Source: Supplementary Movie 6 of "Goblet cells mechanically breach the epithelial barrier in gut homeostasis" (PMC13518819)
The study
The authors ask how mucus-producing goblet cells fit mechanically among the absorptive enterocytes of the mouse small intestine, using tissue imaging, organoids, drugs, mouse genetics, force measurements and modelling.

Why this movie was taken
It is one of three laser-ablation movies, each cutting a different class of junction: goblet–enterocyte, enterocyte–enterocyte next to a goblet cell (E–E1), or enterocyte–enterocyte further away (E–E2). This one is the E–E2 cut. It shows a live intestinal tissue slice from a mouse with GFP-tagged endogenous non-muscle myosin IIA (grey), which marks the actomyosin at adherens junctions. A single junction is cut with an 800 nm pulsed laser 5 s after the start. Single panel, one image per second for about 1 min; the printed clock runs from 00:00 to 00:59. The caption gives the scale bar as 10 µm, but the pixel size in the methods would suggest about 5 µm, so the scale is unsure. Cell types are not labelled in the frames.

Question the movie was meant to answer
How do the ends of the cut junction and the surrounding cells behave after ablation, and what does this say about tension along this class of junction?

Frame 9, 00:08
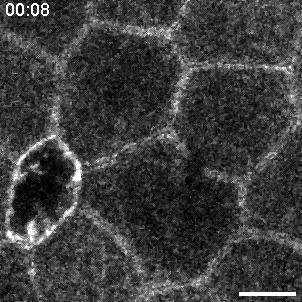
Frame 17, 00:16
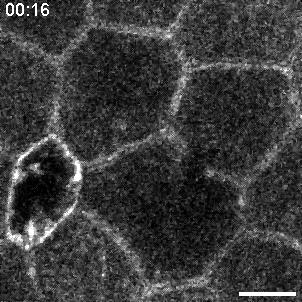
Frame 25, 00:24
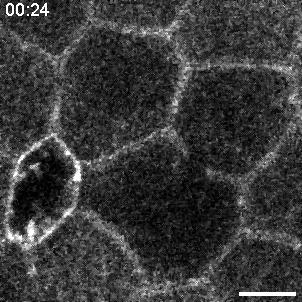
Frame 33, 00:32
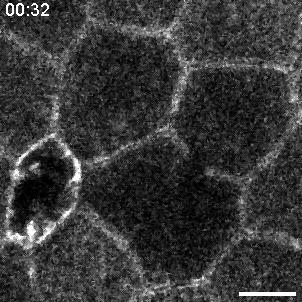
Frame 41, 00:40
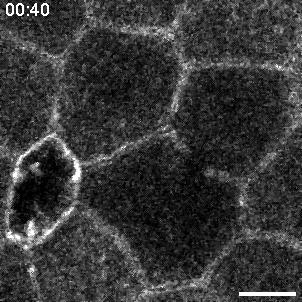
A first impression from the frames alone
The cut junction opens late and steadily instead of recoiling. The gap appears at 00:05, yet the vertices barely move in the first seconds and drift apart over the rest of the minute (earlier notes: unchanged at 00:08, nearly 5% by 00:59). A relaxing elastic junction should move fastest immediately after the cut and then slow. The roughly constant pace suggests a different driver, such as swelling or progressive loss of apical contractility. The notes also report that this distant-class cut opened at least as far by the end as the companion goblet–enterocyte cut, so late displacement could mislead if used to rank tension.

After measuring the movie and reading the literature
Cut gut-cell border opens late, without visible recoil
When a laser cut one border between two gut cells, its ends did not visibly spring apart but crept apart from about 5-10 s after the cut, while both cut cells widened by 3-4% and lost about a third of their fluorescence; why is untested.

What cannot be settled comes first. There is one cut of this class, no leak dye, no depth and no sub-second imaging, and the figure that plots the averages could not be opened. The cause is therefore inferred.

What is seen: in a live slice of mouse intestine, one enterocyte-enterocyte border was cut at 5 s. A border under tension should spring apart at once and then slow. This one did not visibly do so. The myosin signal is broken from frame 6, but the end vertices hold their distance for about ten seconds (-0.08 px in frames 9-11, +0.07 px in frames 12-15). They then part by 3.85 px, or 4.5%, with no plateau. Fitted onset is 4.5-5.5 s after the cut, with intervals that exclude zero in both trackers. Synthetic recoils placed in the same frames were recovered at 81-94%. The observation holds, though "constant pace" is only "steady within noise".

Both cut cells widen by 3-4%, 7 of 8 boundary strips move outward more than any of 6 controls, and both lose about a third of their cytosolic signal relative to uncut regions. This is what the reader's swelling or contractility-loss idea predicts, and I lean towards laser damage, at about 45%.

Several measurements speak against a simple version. Block-by-block changes in area and opening do not correlate, and lower-cell widening starts without the opening's delay. Uniform widening explains only half of the opening, and three other edges of the cut cells hardly change. In the other movies dimming and widening come apart: one cut cell dims by 20% without widening, another widens without extra dimming. Dimming shows no clear outward gradient. Slow viscous release remains a real rival.

The other two movies, one junction each, also show no early recoil and slow opening of 2.2% and 1.15%, but a delay is not resolved in either, and the first lies within its control range. Opening ranks with cut-cell area gain in three movies, which is too few to test.

The reader's note that E-E2 ends further open than G-E is right: 3.5-fold in pixels, twofold in percent. The paper reports about ten-fold faster initial recoil at E-E2 from Kelvin-Voigt fits. In these examples E-E2 is not faster than G-E in the first 10-20 s, but is faster than E-E1 from 15 s. Published protocols already warn that excess laser power deforms tissue. This is a caution about one illustrative movie, not a refutation.

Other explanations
1. Very viscous release of junction tension: about 25%. For: half of the opening is specific to the cut axis; Movies 4 and 5 fit tau about 41 s; the paper reports a plateau near 50 s. Against: delayed onset and no plateau in Movie 6; side edges move outward too.
2. Loss of apical contractility without a membrane hole (the reader's second option): about 20%. Same widening and dimming expected; not separable here.
3. Local focus change or doming that dims and widens the two cut cells: about 10%. A whole-field shift is excluded by uncut regions; a local one is not.
4. Drift, bleaching or tracking noise as cause of the opening: below 5%. Drift cancels in a distance; 0 of 11 control pairs reach 3.85 px, though the largest reaches 2.55.
5. The pulse mainly bleached the border, so no tension was released: possible for the immediate gap; does not by itself explain the widening and was not testable.

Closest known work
Nearest: PMC10366990 (opened), recoil protocol: initial speed reports tension, weak pulses only bleach, excess power causes lasting tissue deformation. Same caution about damage; it does not describe, in the passages read, a delayed opening with widening and dimming of the cut cells. That combination, in one mouse enterocyte cut, is what is left as new.
PMC11518831 (opened): C. elegans actin fibres in four animals kept shortening slowly after the initial retraction and were excluded; there the slow phase follows a fast one.
PMC6424563 (opened): Xenopus vertex recoil does not simply follow junction tension because of medial-apical actomyosin; no delayed widening in the passages read.
PMC6802926 (opened): membrane holes reseal in 10-45 s; compatible with, but no evidence for, the lower cell's levelling off.
PMC5241865 (opened): enterocyte contractility; no relevant ablation passage found.
PMC7721437 (search listing only): wound response and swelling in zebrafish skin.

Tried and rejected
Drift, whole-field focus change and general bleaching; tracker insensitivity; a fast exponential (tau 3-25 s); uniform dilation as sole cause (about half). Area driving the opening was tested with V1 and V2 left out and was not supported by block increments (the upper polygon without them is a noisy triangle, pre-cut sd 1.7%). Withdrawn from my first version: that signal loss clearly spreads outward from the cut, that all 8 edges exceed controls, that synthetic recoil is recovered to within 10%, and that E-E2 is merely "not faster" early (it depends on the comparison class and window).

